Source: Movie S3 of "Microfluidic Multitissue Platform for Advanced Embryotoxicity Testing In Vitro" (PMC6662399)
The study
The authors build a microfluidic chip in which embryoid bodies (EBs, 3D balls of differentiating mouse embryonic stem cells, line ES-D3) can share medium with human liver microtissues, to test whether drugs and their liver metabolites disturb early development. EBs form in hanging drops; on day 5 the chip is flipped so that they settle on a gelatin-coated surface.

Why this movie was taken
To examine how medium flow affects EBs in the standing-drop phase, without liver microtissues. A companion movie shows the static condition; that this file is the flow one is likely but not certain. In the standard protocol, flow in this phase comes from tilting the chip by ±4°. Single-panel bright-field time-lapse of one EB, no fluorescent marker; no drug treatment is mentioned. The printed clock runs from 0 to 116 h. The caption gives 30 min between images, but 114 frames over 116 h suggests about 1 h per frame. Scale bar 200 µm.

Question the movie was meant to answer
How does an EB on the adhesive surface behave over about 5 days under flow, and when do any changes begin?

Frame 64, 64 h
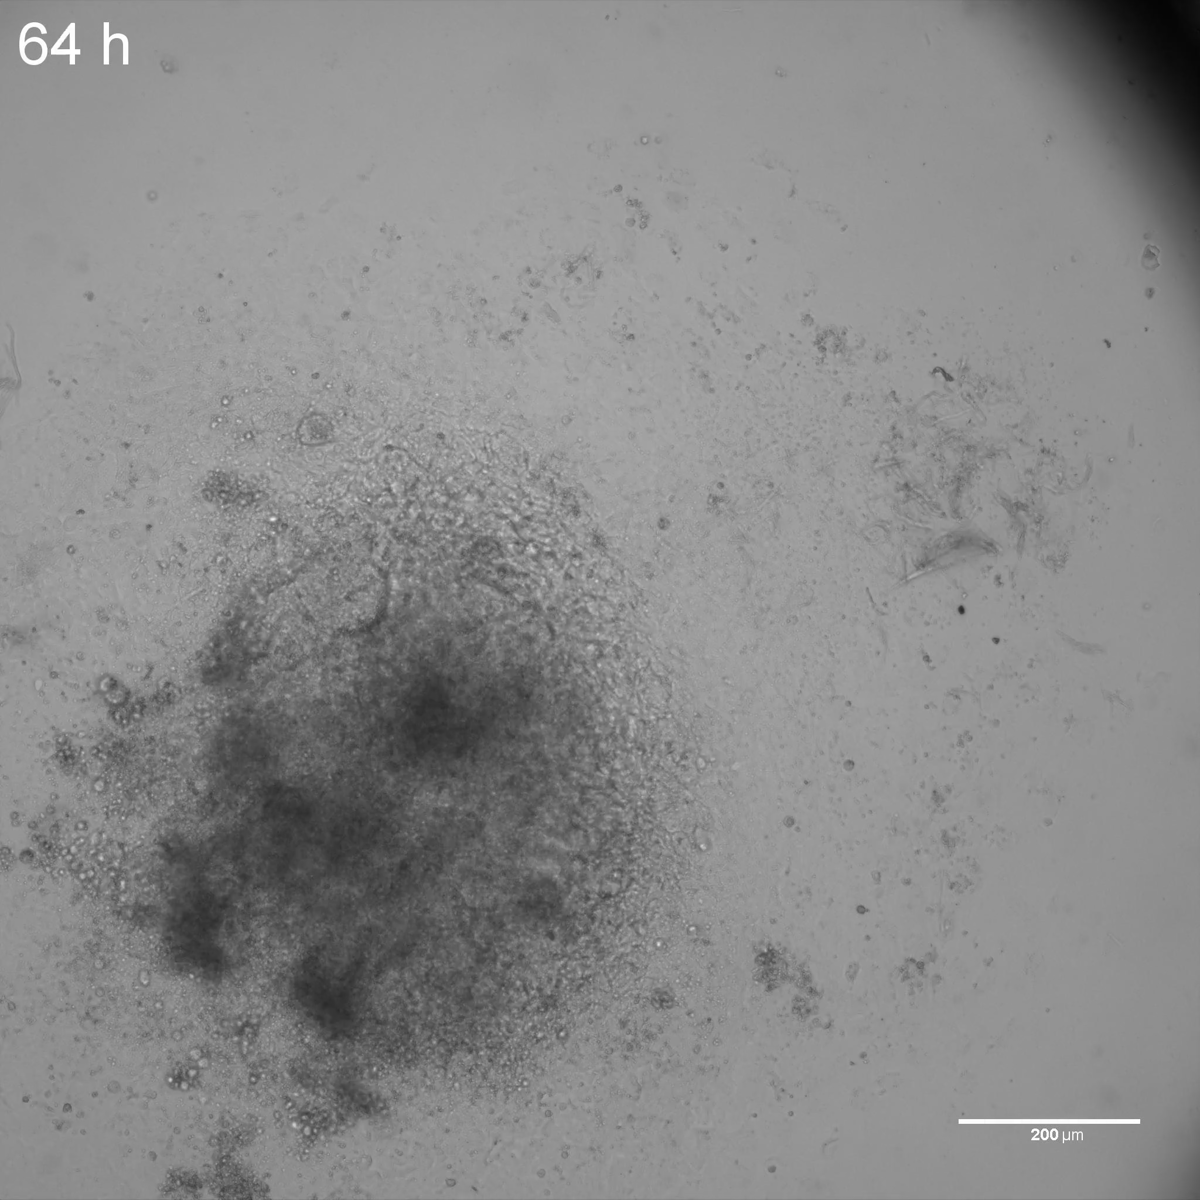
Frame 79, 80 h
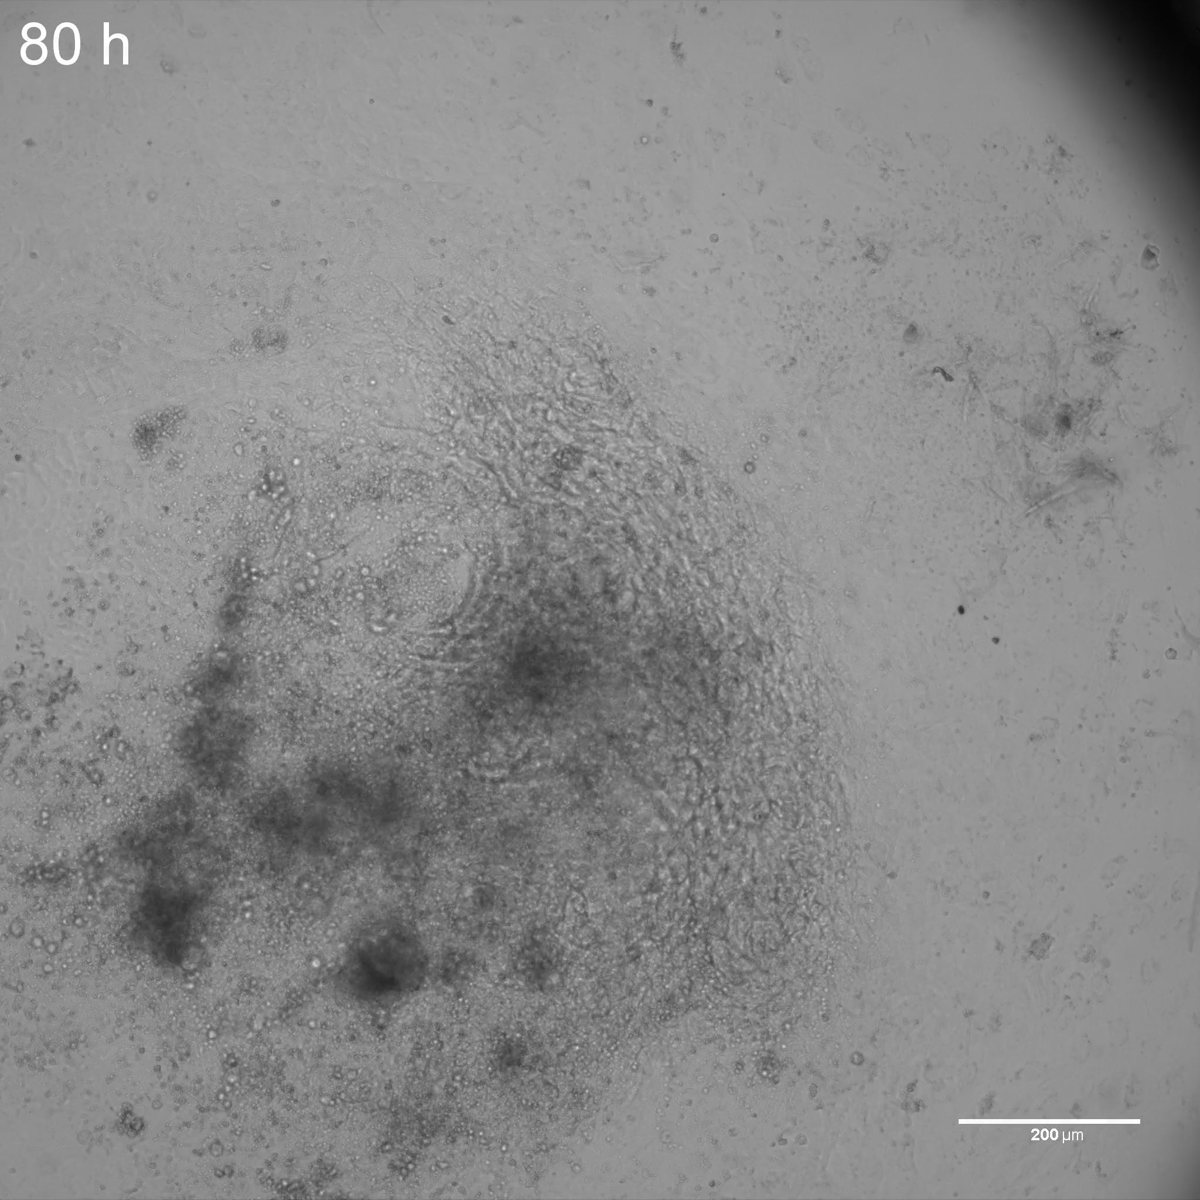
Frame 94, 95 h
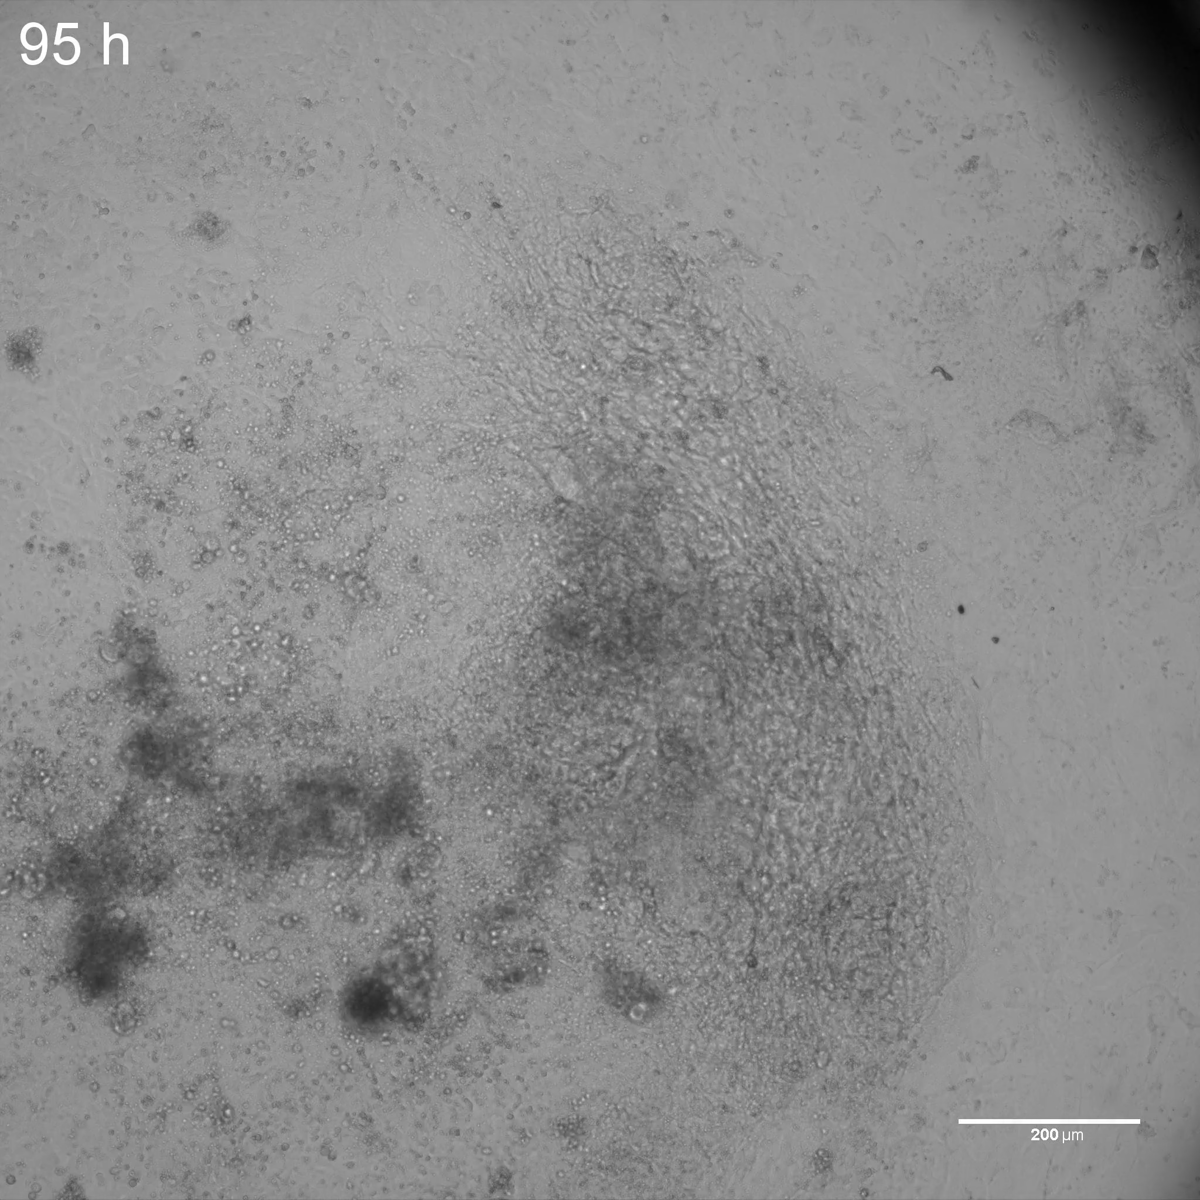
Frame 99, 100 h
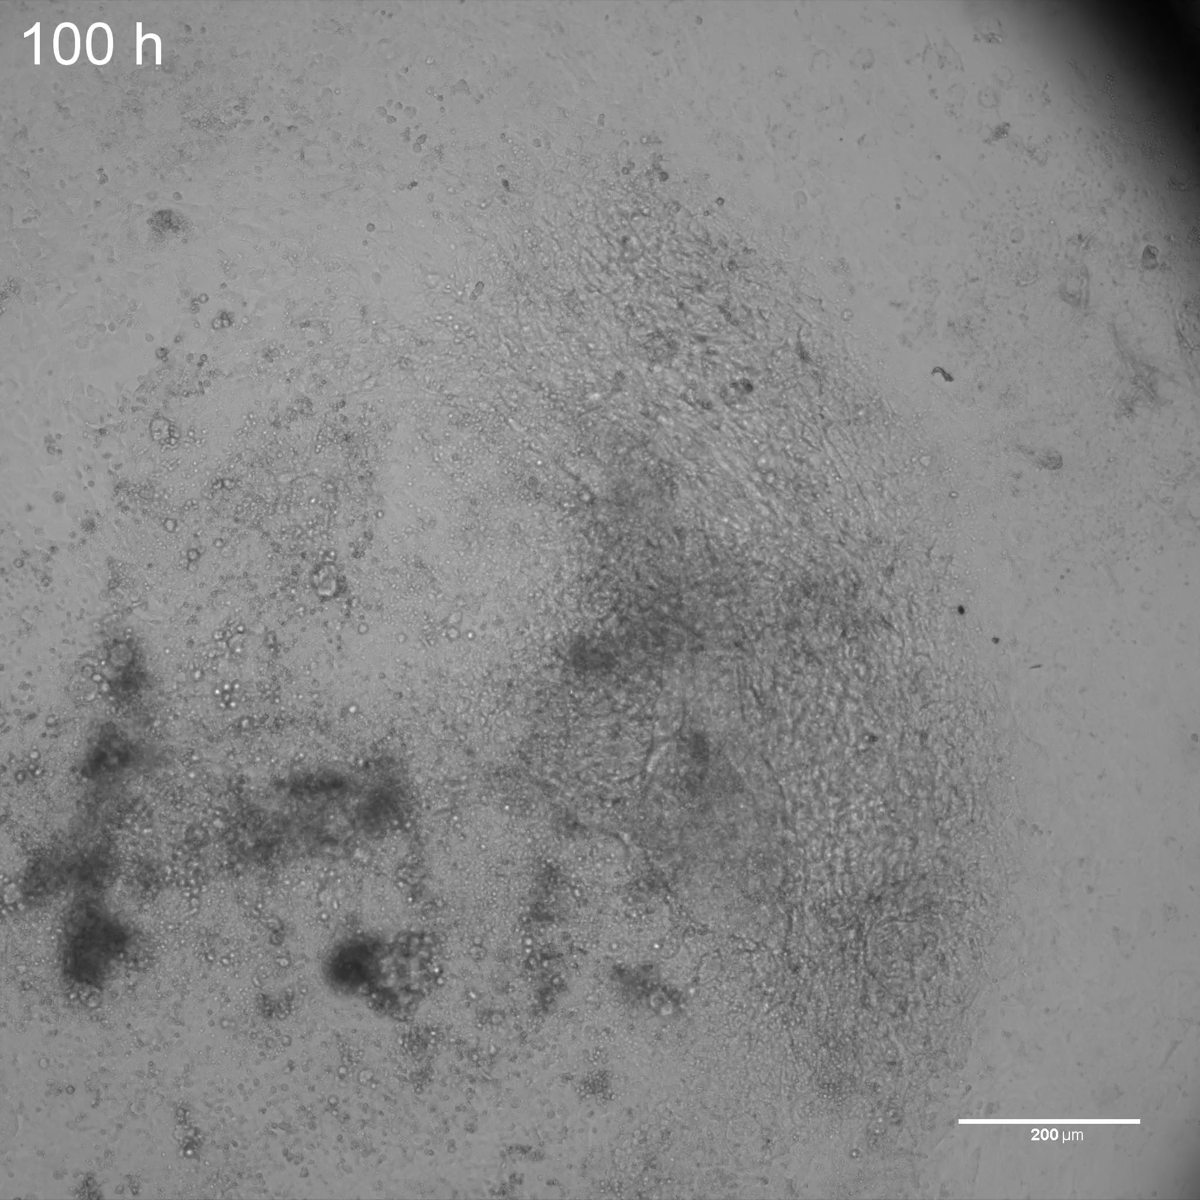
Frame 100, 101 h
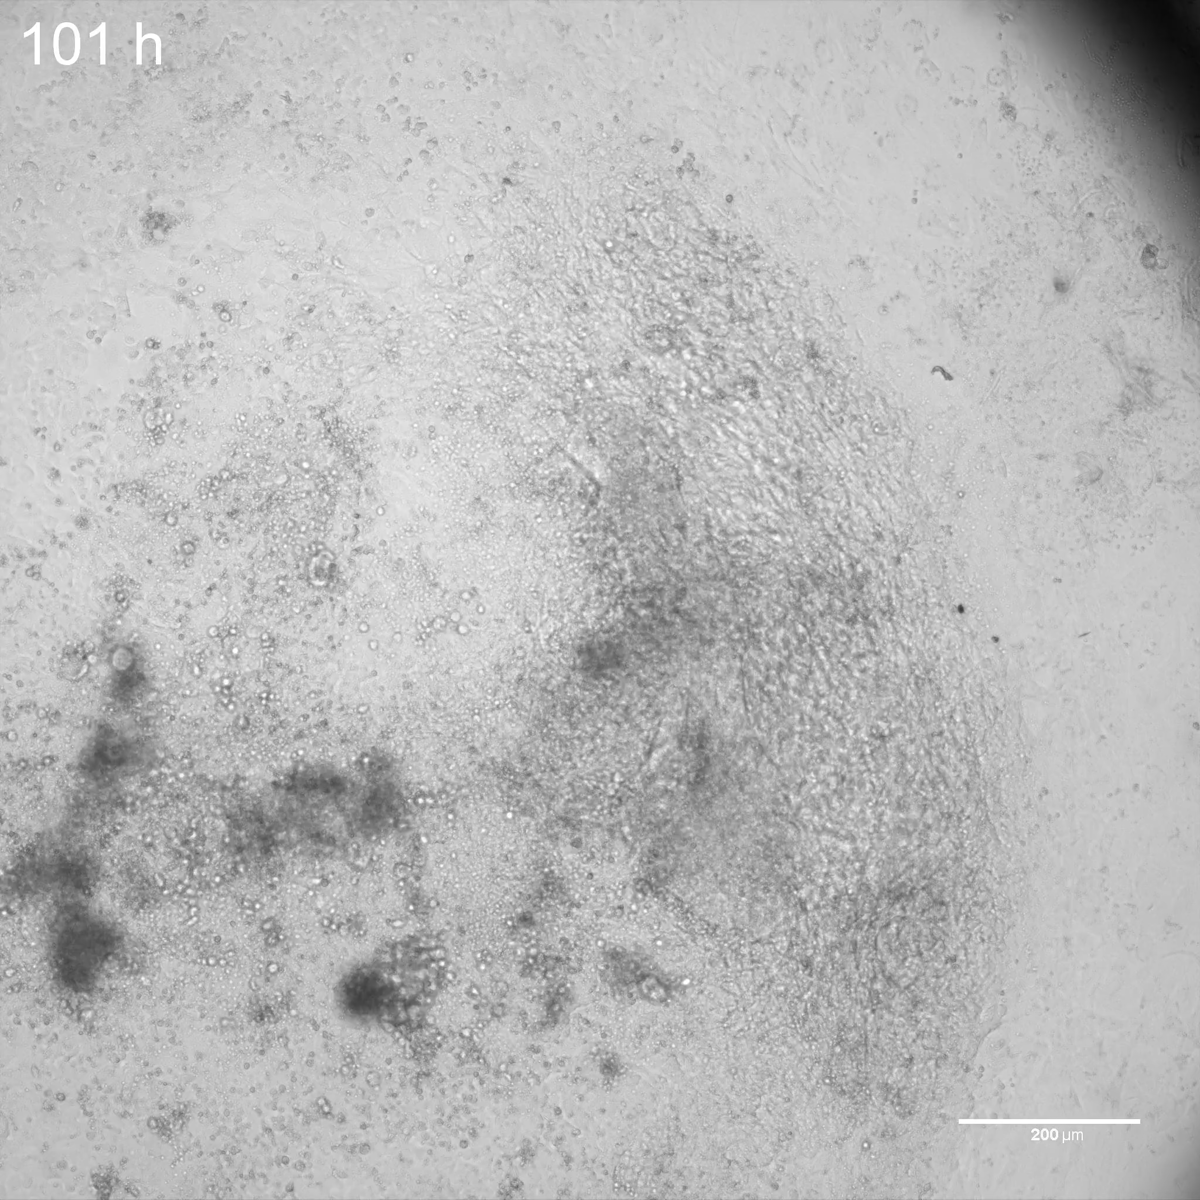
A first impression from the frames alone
A small fold becomes a round hole that keeps widening and may begin the break-up of the body. Frames: a curved fold at about 62-65 h becomes a closed loop at 68 h, roughly 80 µm wide. By 76-80 h it is a much larger pale disc bordered by curved, aligned cells, and it then merges into the broad gap that splits the body. Round cells lie across it. Inference: this resembles nucleation and growth of a hole in a cell layer under tension (tissue dewetting). It could also be a cyst opening at its roof. The site and time appear well defined, so a local weak point may decide where an EB fragments.

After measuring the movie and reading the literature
A spreading embryoid body pulls open a gap
In the one ball of mouse stem cells filmed, a curved fold becomes a round opening and then a gap, mostly because one half of the tissue moves away from a half that hardly moves, with the edge itself also pulling back somewhat in the later hours.

The causal tests come first, because they are missing: bright field cannot show depth, force or an actin cable, so whether this is a tear, a hole or an opened cyst is not settled. The count is one opening in one embryoid body (EB); the single comparable movie shows no clear repeat.

The opening itself is real. The EB has no fold at about 57-59 h, a clear curved fold at 62-65 h, and a nearly closed loop of about 80 x 107 µm at 68 h. The region pales, the edge becomes several nested arcs of aligned cells, and by 80-88 h it has joined the gap that divides the body. Fixed specks on the substrate barely move.

What widens it? The right-hand rim travels about 110 µm between frames 63 and 80, and most of that is shared by the tissue behind it. In frames 62-72 the rim is not reliably faster than tissue 80-160 px behind it (6.4 v 5.2 px/h; difference 1.2, interval -0.1 to 2.4, and its sign depends on where the rim is placed). In frames 72-82 it is faster: 7.2 v 5.1 px/h, an excess of 2.1 (1.1 to 3.15) that survives moving the rim by 10 px. Tissue on the left moves only about 1 px/h the other way. So the early opening is mainly parting of two halves, and later about 30% of the rim speed is retraction relative to its own tissue. The tissue just behind the rim also darkens in this period, as a thickening rim would, although an approaching dense mass confounds that. The first reader's dewetting idea therefore gains partial support late and little early.

The site was thinning from frame 50, with no step at the fold, but was no strain hot spot before it (50th percentile). Divergence there then rose to the 91st, 94th and 98th percentile, partly because the opening is itself being measured.

Fine texture persists inside, and small clear patches appear only from about frame 76, so a through-hole at 68 h is not shown. Small ring-shaped vesicles keep the cyst rival alive.

The static movie offers a weak look-alike arc; another flow EB in Fig. S4 separates into masses, too small to judge. The paper uses the movie for the 40 h spreading delay and describes no opening. Contractile muscle sheets and monolayer models already show spontaneous holes. This is a single, slow case of a known kind.

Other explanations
1. Hole nucleation with self-driven rim retraction (tissue dewetting or elastic recoil) as the main drive throughout, about 18%. For: rounded rim, aligned curved cells, strain localisation, late rim excess of 2.1 px/h and possible rim thickening. Against: about 70% of the rim's speed is shared by tissue 80-160 px behind it even late, no reliable excess in 62-72, and the left side moves only about 1 px/h.
2. Cyst or lumen whose roof opens, about 18%. For: smooth curved wall, near-circular loop at 68 h, a small ring at its lower end, another small ring-shaped vesicle at the upper edge from frame 49; EBs are known to form cysts. Against: no closed lumen seen before the fold, optical density falls with no step, left wall hardly visible. A lumen could also supply the starting edge, which the data do not exclude.
3. Loose cells moving aside, or a focus change, about 4%. Against: one continuous rim for about 28 h and fixed specks steady.

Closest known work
Nearest: PMC10008632 (opened at passages). Smooth muscle sheets spontaneously form a hole by contractile forces, modelled as brittle fracture then dewetting; early holes may still be covered by strained cells. Same: spontaneous opening in a multilayer with cells still across it. Differs: cell speeds peak near 150 µm/h with recoil and aggregate formation; here about 7-8 µm/h, mostly shared with the tissue behind.
PMC13469578 (opened at passages): model of spontaneous holes in monolayers, with strain localising at the nucleation point just before the hole and cells aligning along the rim. Same: rim alignment and strain at the opening. Differs: flat model monolayer; here strain was not high at the site in frames 55-61.
PMC7599659 (opened at passages): review; EBs form cystic cavities. It covers the cyst rival, not this break-up.
PMC4048262: seen in search only. Douezan and Brochard-Wyart 2012, Dewetting of cellular monolayers: seen only as a citation in a check, not read.
Left as new: only the setting (EB outgrowth) and the slow timing, in one EB.

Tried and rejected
My first version said that the rim moves no faster than its tissue; the paired test in a check shows that this holds, at best, only for frames 62-72, and it was withdrawn for 72-82. The claim that the left side is stationary was also narrowed: patches there move slowly left (-2.0 to -2.65 px/h at two offsets). Circle fitting of the hole radius was not attempted: the left edge is faint and nested arcs replace one rim from frame 74. Texture as a test for bare substrate is weak, because the background patch itself rose from 0.43 to over 3 as loose cells spread into it. The site as a pre-existing strain hot spot was tested and rejected (50th percentile). Drift and brightness artefacts were rejected. Rim anchors were hand-read, which is why the paired test was repeated with +10 and -10 px shifts. One script failed at the scale bar and was rerun.

